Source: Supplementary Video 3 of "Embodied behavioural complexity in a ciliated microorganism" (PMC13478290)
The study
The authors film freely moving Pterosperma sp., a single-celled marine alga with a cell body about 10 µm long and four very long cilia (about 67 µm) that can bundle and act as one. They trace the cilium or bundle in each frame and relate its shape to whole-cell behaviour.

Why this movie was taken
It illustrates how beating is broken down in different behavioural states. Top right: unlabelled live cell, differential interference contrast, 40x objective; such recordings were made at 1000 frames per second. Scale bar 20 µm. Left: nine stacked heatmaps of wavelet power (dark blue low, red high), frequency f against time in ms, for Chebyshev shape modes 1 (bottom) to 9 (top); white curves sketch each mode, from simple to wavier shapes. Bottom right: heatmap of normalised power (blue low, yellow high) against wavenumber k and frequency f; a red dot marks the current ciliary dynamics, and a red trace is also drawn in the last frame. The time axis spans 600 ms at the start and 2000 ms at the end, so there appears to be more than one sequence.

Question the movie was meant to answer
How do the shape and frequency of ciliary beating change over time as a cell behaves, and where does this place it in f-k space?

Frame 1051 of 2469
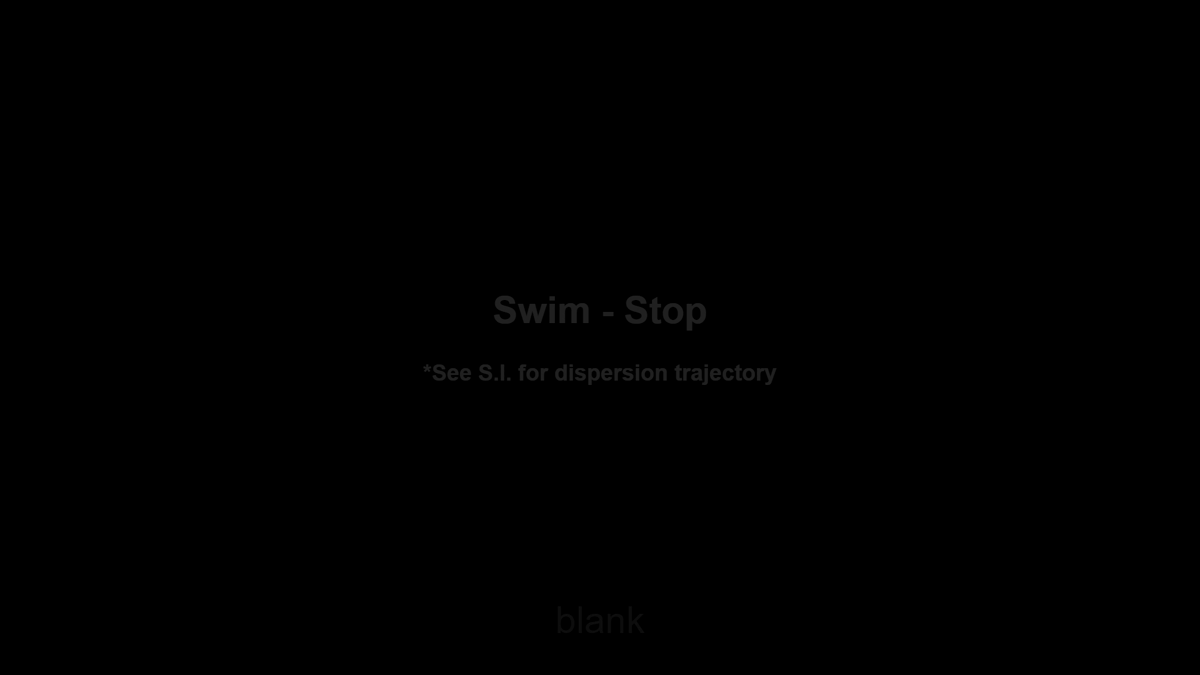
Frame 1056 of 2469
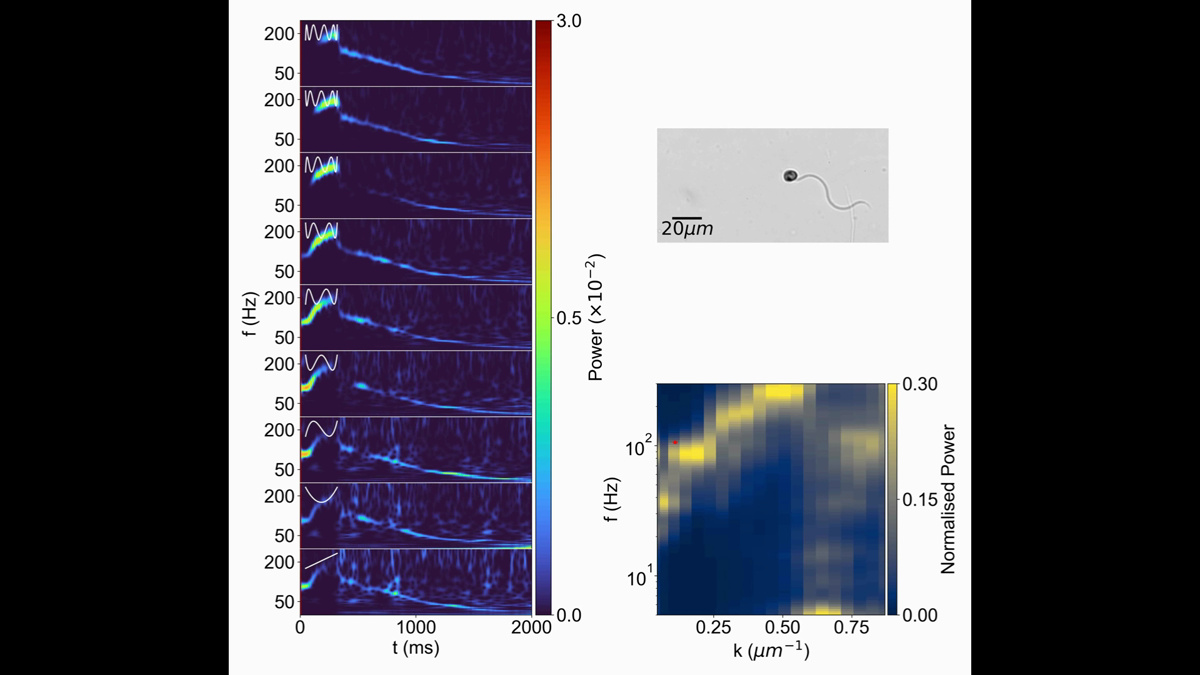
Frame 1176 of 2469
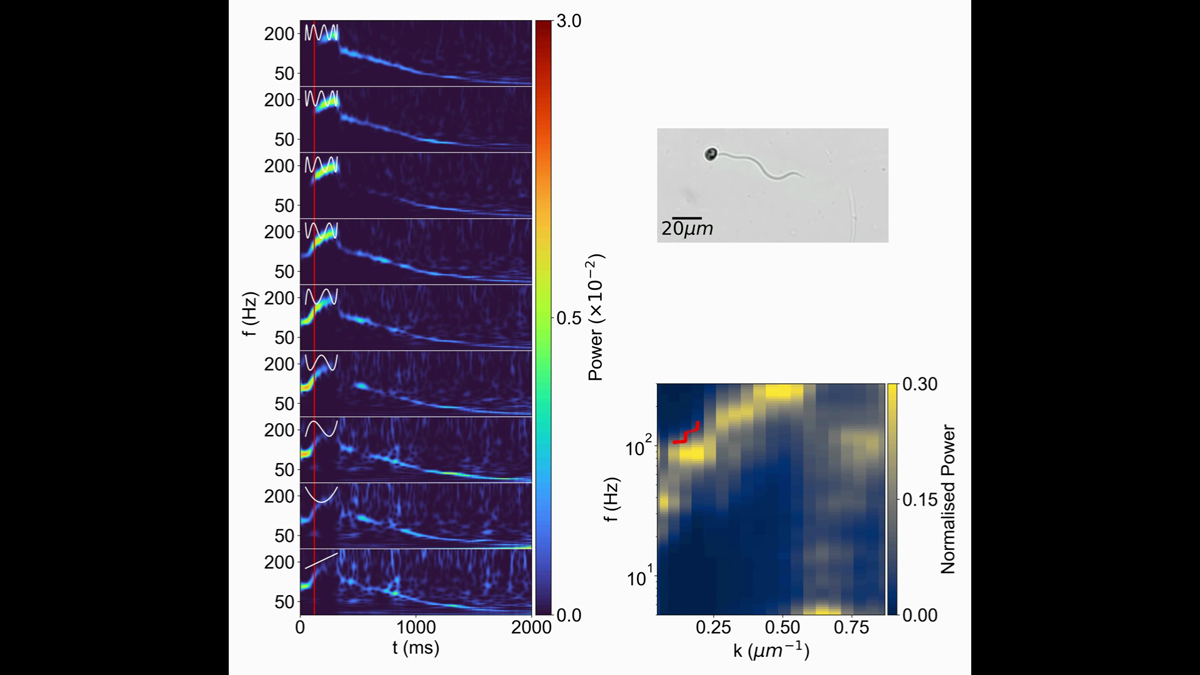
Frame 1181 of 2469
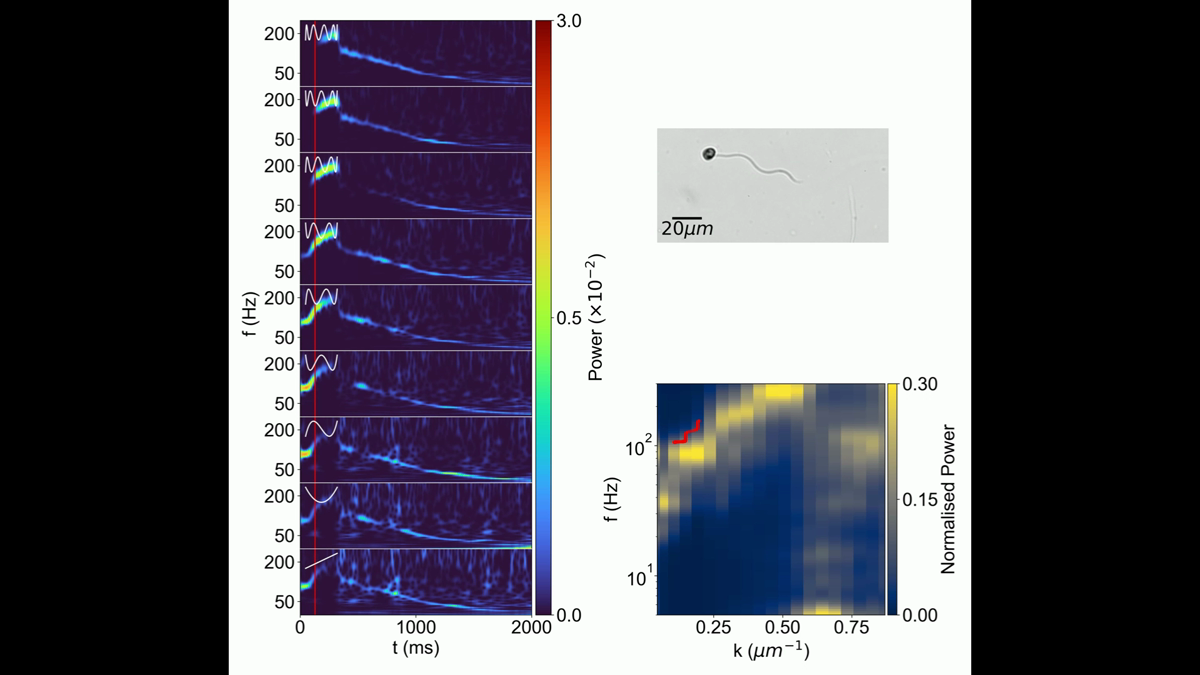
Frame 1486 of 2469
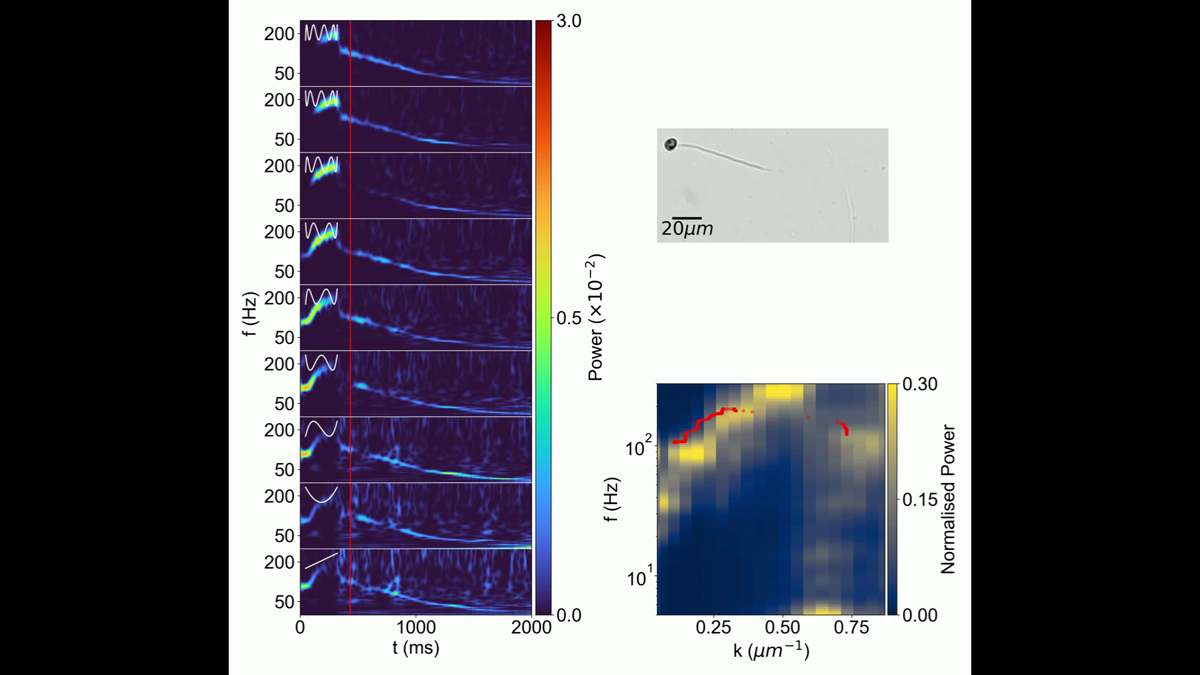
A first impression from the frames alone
Stopping is a jump to a separate wave branch after a gradual throttle-down. Seen: the beat rises smoothly to about 190 Hz at k near 0.3 per µm as speed falls. Strong power then collapses within tens of milliseconds, and the trace passes through a few scattered points to a separate strand near k 0.7 that starts at about 150 Hz and falls quickly toward 125 Hz. Inference: the axoneme may lose stability of the large-bend mode at a threshold, exposing or creating a short-wave mode. The ripple might already run beneath the swimming bends, hidden by their size.

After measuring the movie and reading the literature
Stopping alga swaps one ciliary wave for another
In the one filmed halt, the large swimming wave on this alga's cilium bundle keeps its rhythm (about 190 beats a second) while dying away over tens of milliseconds, first near the tip, as a slower, much smaller wave of about half the wavelength takes over.

What could not be tested comes first. This is 1 halt in 1 cell, at 5 ms sampling, with four cilia unresolved inside one bundle. Neither of the 2 other movies opened contains a halt, no restart is shown, and I did not measure a ramp without a halt as a control. Cause and mechanism are untested.

A Pterosperma cell swims with its long cilia bundled. In the Swim-Stop clip the beat speeds up, shrinks, and the cell halts. The plotted jump is real: the dot leaves k about 0.34 per um and reappears at 0.70 within about 5 ms. The dot is a soft-max-weighted mean, so its path need not be that of one wave. My simulated crossfades moved it in about 10-25 ms and only to k 0.51, so they do not explain the jump fully.

The bundle itself says more. After the halt it carries a base-to-tip ripple, whole-length k 0.60-0.62, about 0.15 um in amplitude, slowing from 132 to 92 Hz and agreeing with the authors' ridge where I compared them. It stands about tenfold above the neighbouring band. One stopped cilium in Video 2 has k 0.63, 0.12 um, 11 Hz. The ripple may thus be the resting wave running fast; that link is across two cells, and locally k varies (proximal fits 0.46-0.52).

The handover takes tens of milliseconds. The swimming wave keeps about 190 Hz and k 0.28 as it fades; the distal half loses most of it by about 300 ms, the proximal half by about 340 ms. From the 290-330 ms window the distal half carries a roughly 160 Hz, k 0.64-0.68 wave while the base still swims. Against two clean waves: the spectrum is oblique at 290-330 ms, distal ripple frequency slides from 162 to 136 Hz, and single-tone distal fits stay at long wavelength until about 350 ms. I put the handover at 0.7.

A full-size ripple at 140-160 Hz hidden beneath the bends is largely excluded for 240-290 ms: injected 0.16 um came back at a median 0.160 um, the data held 0.033-0.039 um. A smaller one near the swimming frequency is not excluded. The instability threshold remains inference.

The paper reports the ramp, both branches and the Stop band, calls only exit discontinuous, and draws entry as a connected path (Fig. 3h). Figs 1, 2 and the SI figures were not viewed as images. Stopped flagella with small oscillations are known in Pyramimonas. What is left as new is the order of events in one halt. The decisive check is the authors' 1 kHz traces of many halts, split into proximal and distal halves.

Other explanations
1. Continuous sweep of one wave through k 0.4-0.6, or a wavelength gradient along the bundle (0.22). For: oblique ridge at 290-330 ms; whole-length short-wave fit drifts from k 0.50 (the search limit) to 0.62; distal frequency slides; single-tone distal fits never sit at 0.64 before 350 ms. Against: the long wave keeps k 0.28 and about 190 Hz to extinction, two maxima coexist at 300-350 ms, distal two-dimensional k is 0.64-0.72 when first separable.
2. Tracking failure alone (0.03). Against: ripple recovered from raw pixels at the authors' frequencies.
3. Abruptness of the dot is mainly metric (0.5, compatible with the handover). For: the marker is a soft-max-weighted mean, sigma 25, so intermediate dots need not be waves. Against: my simulated crossfades shifted over about 10-25 ms, slower than the observed 5 ms or so, and reached k 0.51, not 0.70. The simulation therefore does not reproduce the jump.
4. Full-size ripple already running beneath the swimming bends (0.05 at 140-160 Hz). Ripples of 0.16 um at 150 Hz injected at 240-290 ms returned a median of 0.160 um; the data held 0.033-0.039 um. Not excluded: a ripple of up to about half size near 165-178 Hz (base 0.07-0.08 um), or any before about 220 ms.
5. Loosening of the bundle, or one cilium stopping before the others (0.15, could coexist). Not resolved.

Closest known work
Nearest: PMC13478290 (source, opened): same ramp, branches, Stop band and this very trace. PMC7616082 (Wan and Goldstein, Pyramimonas, passages opened): slow entry into stop by deactivating subsets of flagella, small-amplitude oscillation in stopped flagella likened to hyperoscillations, Hopf-like onset; no wavelength-resolved swap in the passages read. PMC5383814 (flagellar model, passages opened): unstable modes near a Hopf point, square-root amplitude, frequency falling as activity rises; no second wave branch in the passages read. PMC5680276 (human sperm second harmonic, not opened, search summary only): two superposed frequencies at 2:1; here the second wave is slower and not harmonic.
Left as new: the order of events within one halt (fixed-frequency extinction, distal half first, short wave overlapping it), and the upper limit on a hidden ripple.

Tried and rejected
Speed of the red dot as evidence of a threshold: not used, as it is a weighted mean; but my simulation did not reproduce its 5 ms jump or its k either. Single-tone distal fits: unstable near the handover, reported as counter-evidence. Per-frame distal k 0.62 amplitude before about 285 ms is 0.24-0.44 um with the swim phase step, so it is leakage and gives no onset. Heatmap modes 1-4 before about 320 ms are contaminated by the white sketches. Only every fifth frame exists here, so frequencies rely on alias-resolved phase, checked against the authors' ridge after the halt. Video 4 ramp viewed, not measured. The movie's first sequence (ramp without halt) was not measured as a control. No restart is shown.

